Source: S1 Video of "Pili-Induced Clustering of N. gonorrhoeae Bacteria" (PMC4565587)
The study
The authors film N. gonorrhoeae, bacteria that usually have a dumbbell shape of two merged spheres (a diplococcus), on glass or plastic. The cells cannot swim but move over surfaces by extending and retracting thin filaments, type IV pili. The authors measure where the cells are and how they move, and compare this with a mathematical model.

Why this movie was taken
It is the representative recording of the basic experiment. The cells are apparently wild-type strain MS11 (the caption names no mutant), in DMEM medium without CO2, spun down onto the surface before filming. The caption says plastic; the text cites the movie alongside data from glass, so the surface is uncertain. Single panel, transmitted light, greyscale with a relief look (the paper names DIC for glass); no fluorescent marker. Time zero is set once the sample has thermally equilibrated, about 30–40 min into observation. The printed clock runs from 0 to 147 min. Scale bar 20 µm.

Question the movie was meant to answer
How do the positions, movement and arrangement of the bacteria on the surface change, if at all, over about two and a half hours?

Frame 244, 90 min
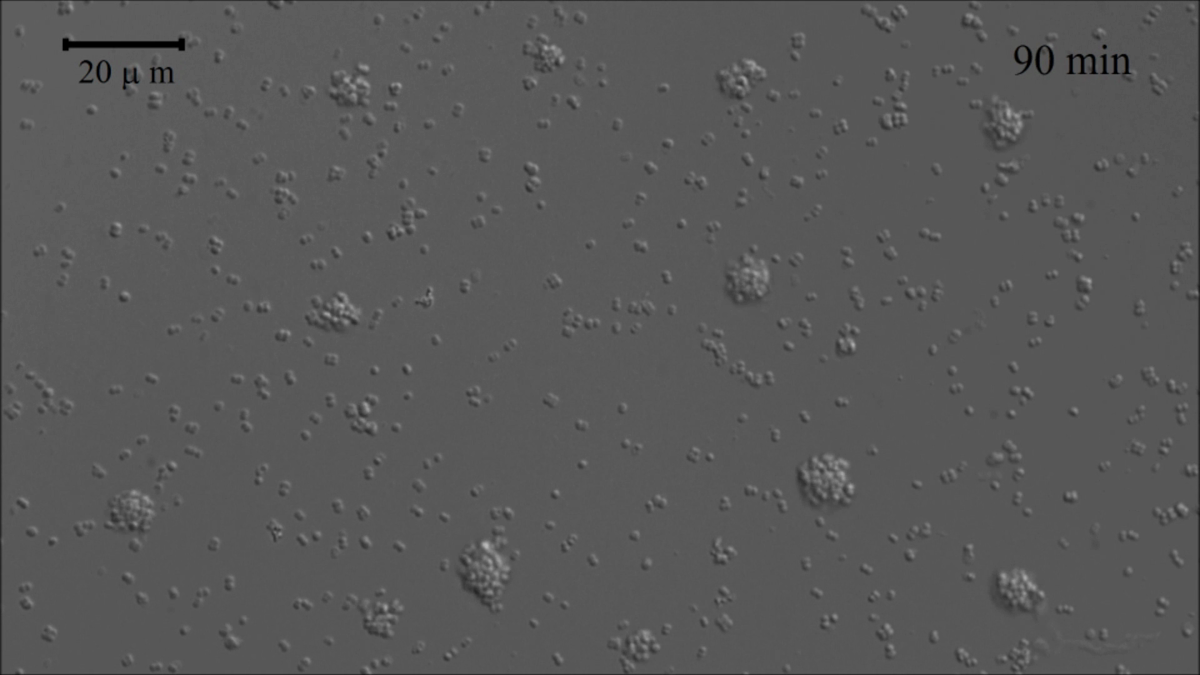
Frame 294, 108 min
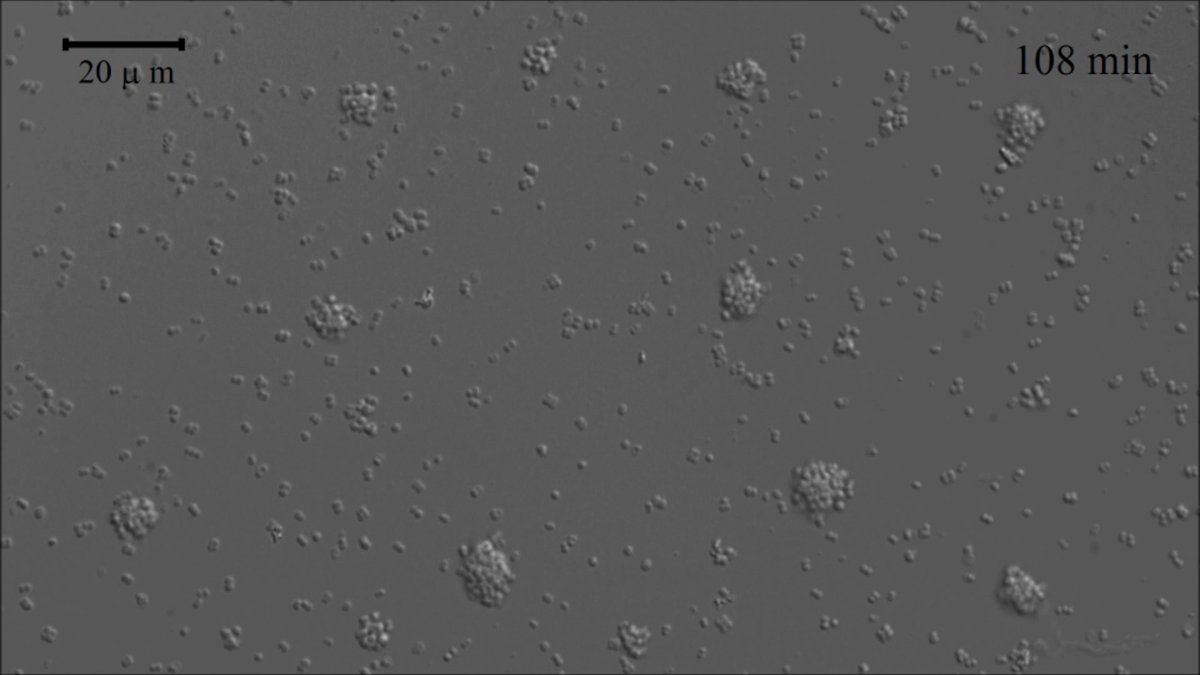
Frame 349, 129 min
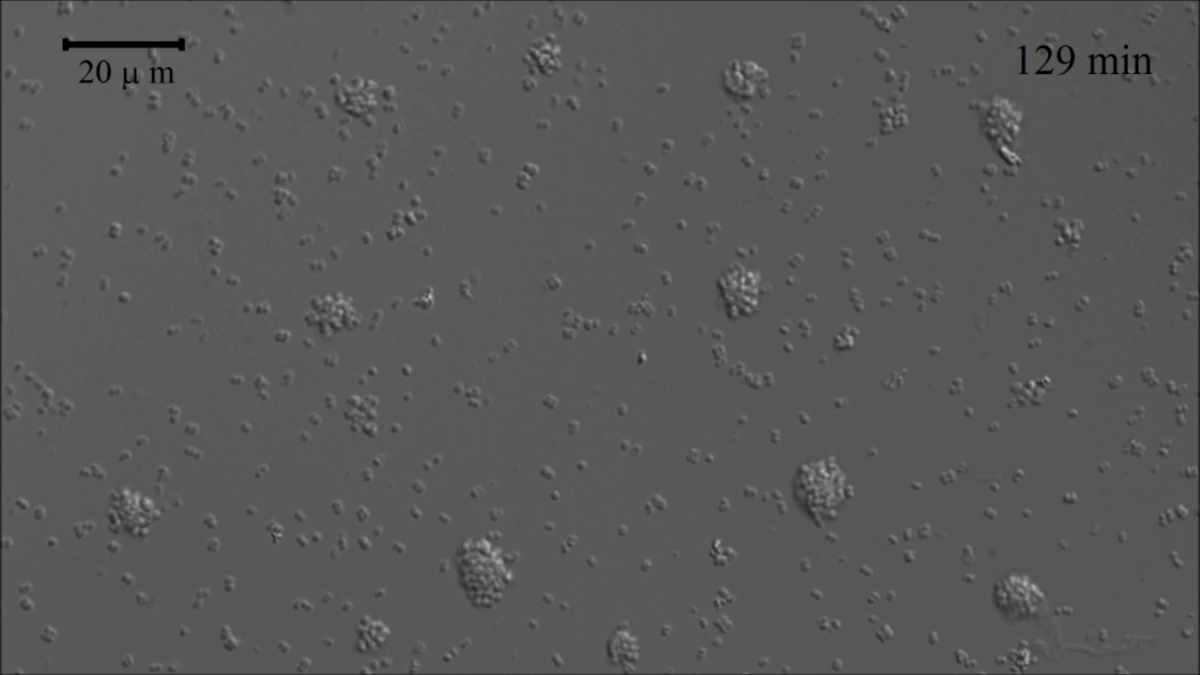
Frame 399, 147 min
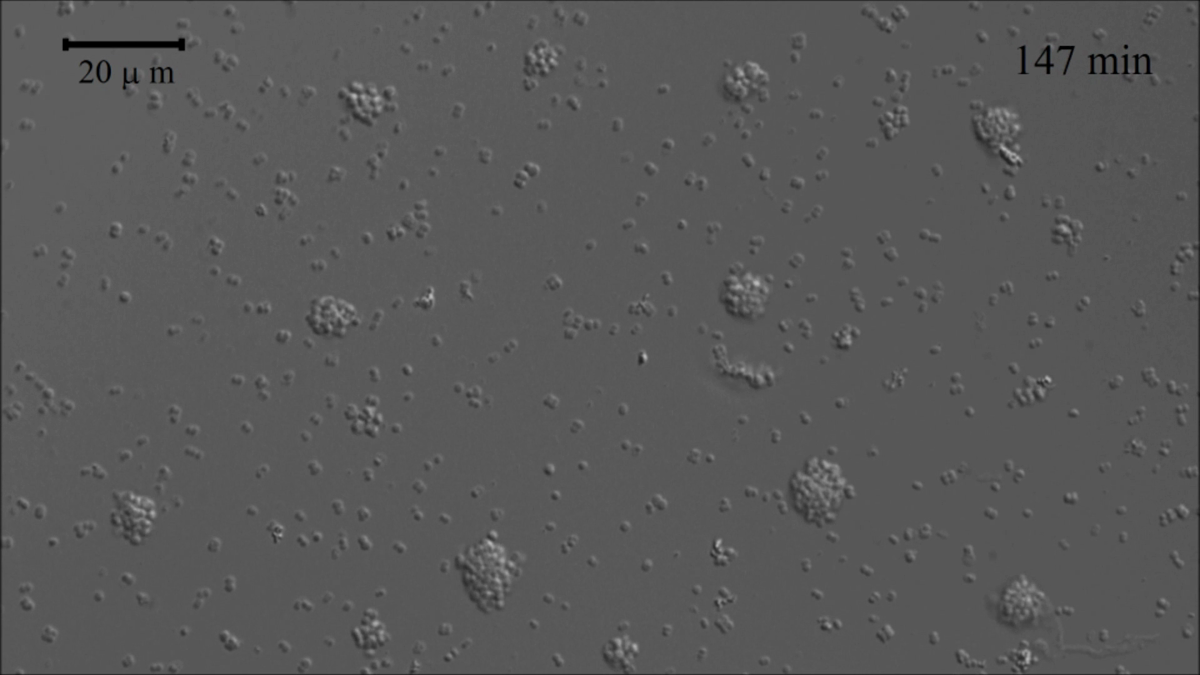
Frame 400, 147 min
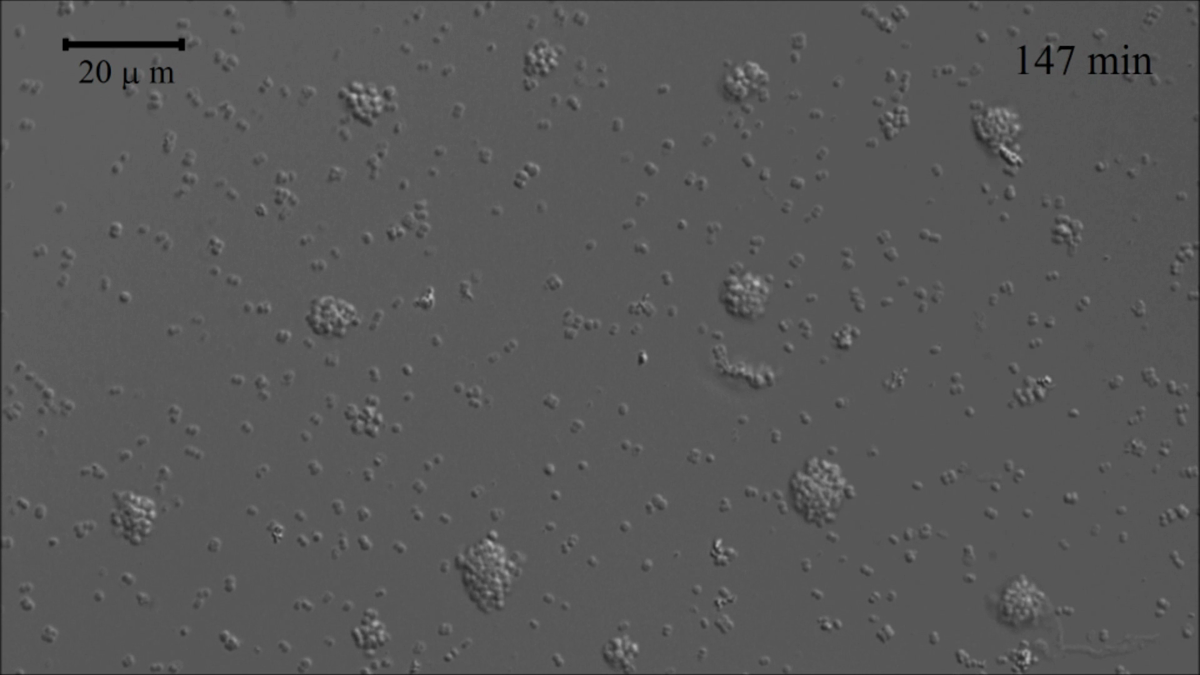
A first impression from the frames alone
A long-anchored string of cells abruptly becomes a thick ridge with a streaked halo. Seen: the string stays in place with separate, normal-looking cells through 132 min. By 135 min it is a thick, nearly continuous ridge with a faint streaked halo on one side, and it stays so to 147 min without travelling. Nearby free diplococci keep their normal relief, so a global focus change is unlikely. Inference: a step within 3 min suggests extracellular material settling onto the cells, lysis of some cells releasing a gel, or cells lifting together off the surface. Gradual growth or ordinary pilus-driven gathering, which should shorten or round the string, does not explain it.

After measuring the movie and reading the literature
Translucent material lands on a string of gonococci
In one of one movie, within one three-minute gap, translucent streaked material appeared on a fixed string of gonorrhoea bacteria and stayed; it roughly tripled what was optically there, so it probably came from outside the string, but its identity and how it arrived were not tested.

What cannot be said comes first: nothing in this movie identifies the material, shows it arriving, or excludes a local height change by z-stack. There is one event, on one string, in the only movie.

What is seen is solid. The movie contains 50 distinct images, 3 min apart. Between 132 and 135 min (file frames 365 and 366) a fixed string of gonococci gains a thick relief with rays above and a shadow below, and keeps it in 5 of 5 remaining images. Contrast rises from 5.8 to 10.3, then creeps to 11.3. Three of three neighbouring cells are unchanged. Among 10,419 overlapping window-times stable before and after, it is the largest lasting step, twice the next. Fig 1 of the paper prints the ridge at 144 min without comment; at 96 min only a faint string is there.

In DIC, the first moment of brightness along the shear axis tracks how much material is present. I tested it by adding known numbers of real particles: 20 came back as 22, with a range of 16 to 31. By difference images the string gained 15 to 22 particle equivalents, against −1 to 3 in a quiet period, when it had held roughly 5 to 10. The measure has failures: a crowded control box read negative, isolated groups read low, and simulated blur lowers it. It supports a large gain, not a count. A gain is not expected if the string's own cells merely burst or lifted; it is expected if something was added.

The field does hold free translucent material. At 27 min, in one image, a web touches this string and the colony above, and it is gone 3 min later. From 45 min a strand lies at bottom right. No continuity between web and deposit was seen. Some new relief is cell-sized, and the colony above shrank in outline for one image (2492 to 2220 px, then 2425), so a few arriving cells remain possible.

Gonococcal biofilms are known to rest on extracellular DNA from autolysis or secretion, so lysate from cells elsewhere is plausible; medium or agar residue is equally so. Of the first reader's three ideas, settling of extracellular material is the best supported; string lysis and lifting are disfavoured but not excluded. This is probably a one-off deposit of debris, useful as a caution when object size is read as cell number. DNA and viability dyes, DNase, z-stacks and a cell-free dish would decide.

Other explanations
Lysis of string cells releasing a gel (about 0.08). For: abrupt; gonococci autolyse. Against: no string cell visibly vanishes and the total signal rises. The overlaid middle group could hide one lost cell.
Cells, or a shed piece of the colony above, joining (about 0.10). For: new cell-sized dark relief between the left and middle groups; colony outline 2492→2220 px at the event, below its earlier 2311–2492 range, and moment 79.0→71.7. Against: outline back to 2425 px in the next image; moment within its 66.8–86.2 scatter; object count 25 before and after; rays and halo are not cell-like.
Lifting or local focus or surface-height change (about 0.05). For: out-of-focus haze, and no z-stack exists; the moment is not fully focus-proof (simulated blur moved it 12.8→7.1). Against: blur lowered contrast and moment while both rose; 3 of 3 neighbours are unchanged.
Growth or pilus gathering, or an encoding artefact (about 0.02 together). Against: a single 3 min step without shortening; the ridge is also printed in Fig 1 at 144 min.

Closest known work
Nearest opened: PMC12221376 (passages read). N. gonorrhoeae lacks exopolysaccharide genes and builds biofilm on extracellular DNA, possibly from autolysis or secretion. Same organism and a plausible material; differs in being endpoint biofilm imaging. Left as new: one dated arrival of unidentified material on a fixed string.
PMC13584700 (passages read): review of eDNA in Neisseria biofilms and its sources; no such event in the passages read.
PMC4834629 (passages read): explosive lysis in Pseudomonas releases eDNA and destroys the cell; here no cell is seen to vanish.
PMC6411758 (not opened; opening only): meningococcal autolysis and eDNA in biofilm.
PMC9136125 (could not be opened): eDNA mobility in gonococcal colonies.

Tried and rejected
Drift: sub-pixel to 1 px common jitter only. Repeated frames: real, so only 50 images count. Tile SD steps alone: steps this large also occur elsewhere (0.17% of tile steps), so a stable-before-and-after test was used. Moment in absolute terms: unreliable in a crowded control box and larger boxes (pre 2.8–13.1), so replaced by difference images and tested by injection. Only 4 empty windows were available as injection backgrounds. Mass taken from the colony above: not resolved. Bright objects on the top-right colony and at bottom right: gradual, not counted as repeats. My first web width of about 40 µm was by eye; the thresholded core is 23×21 µm.

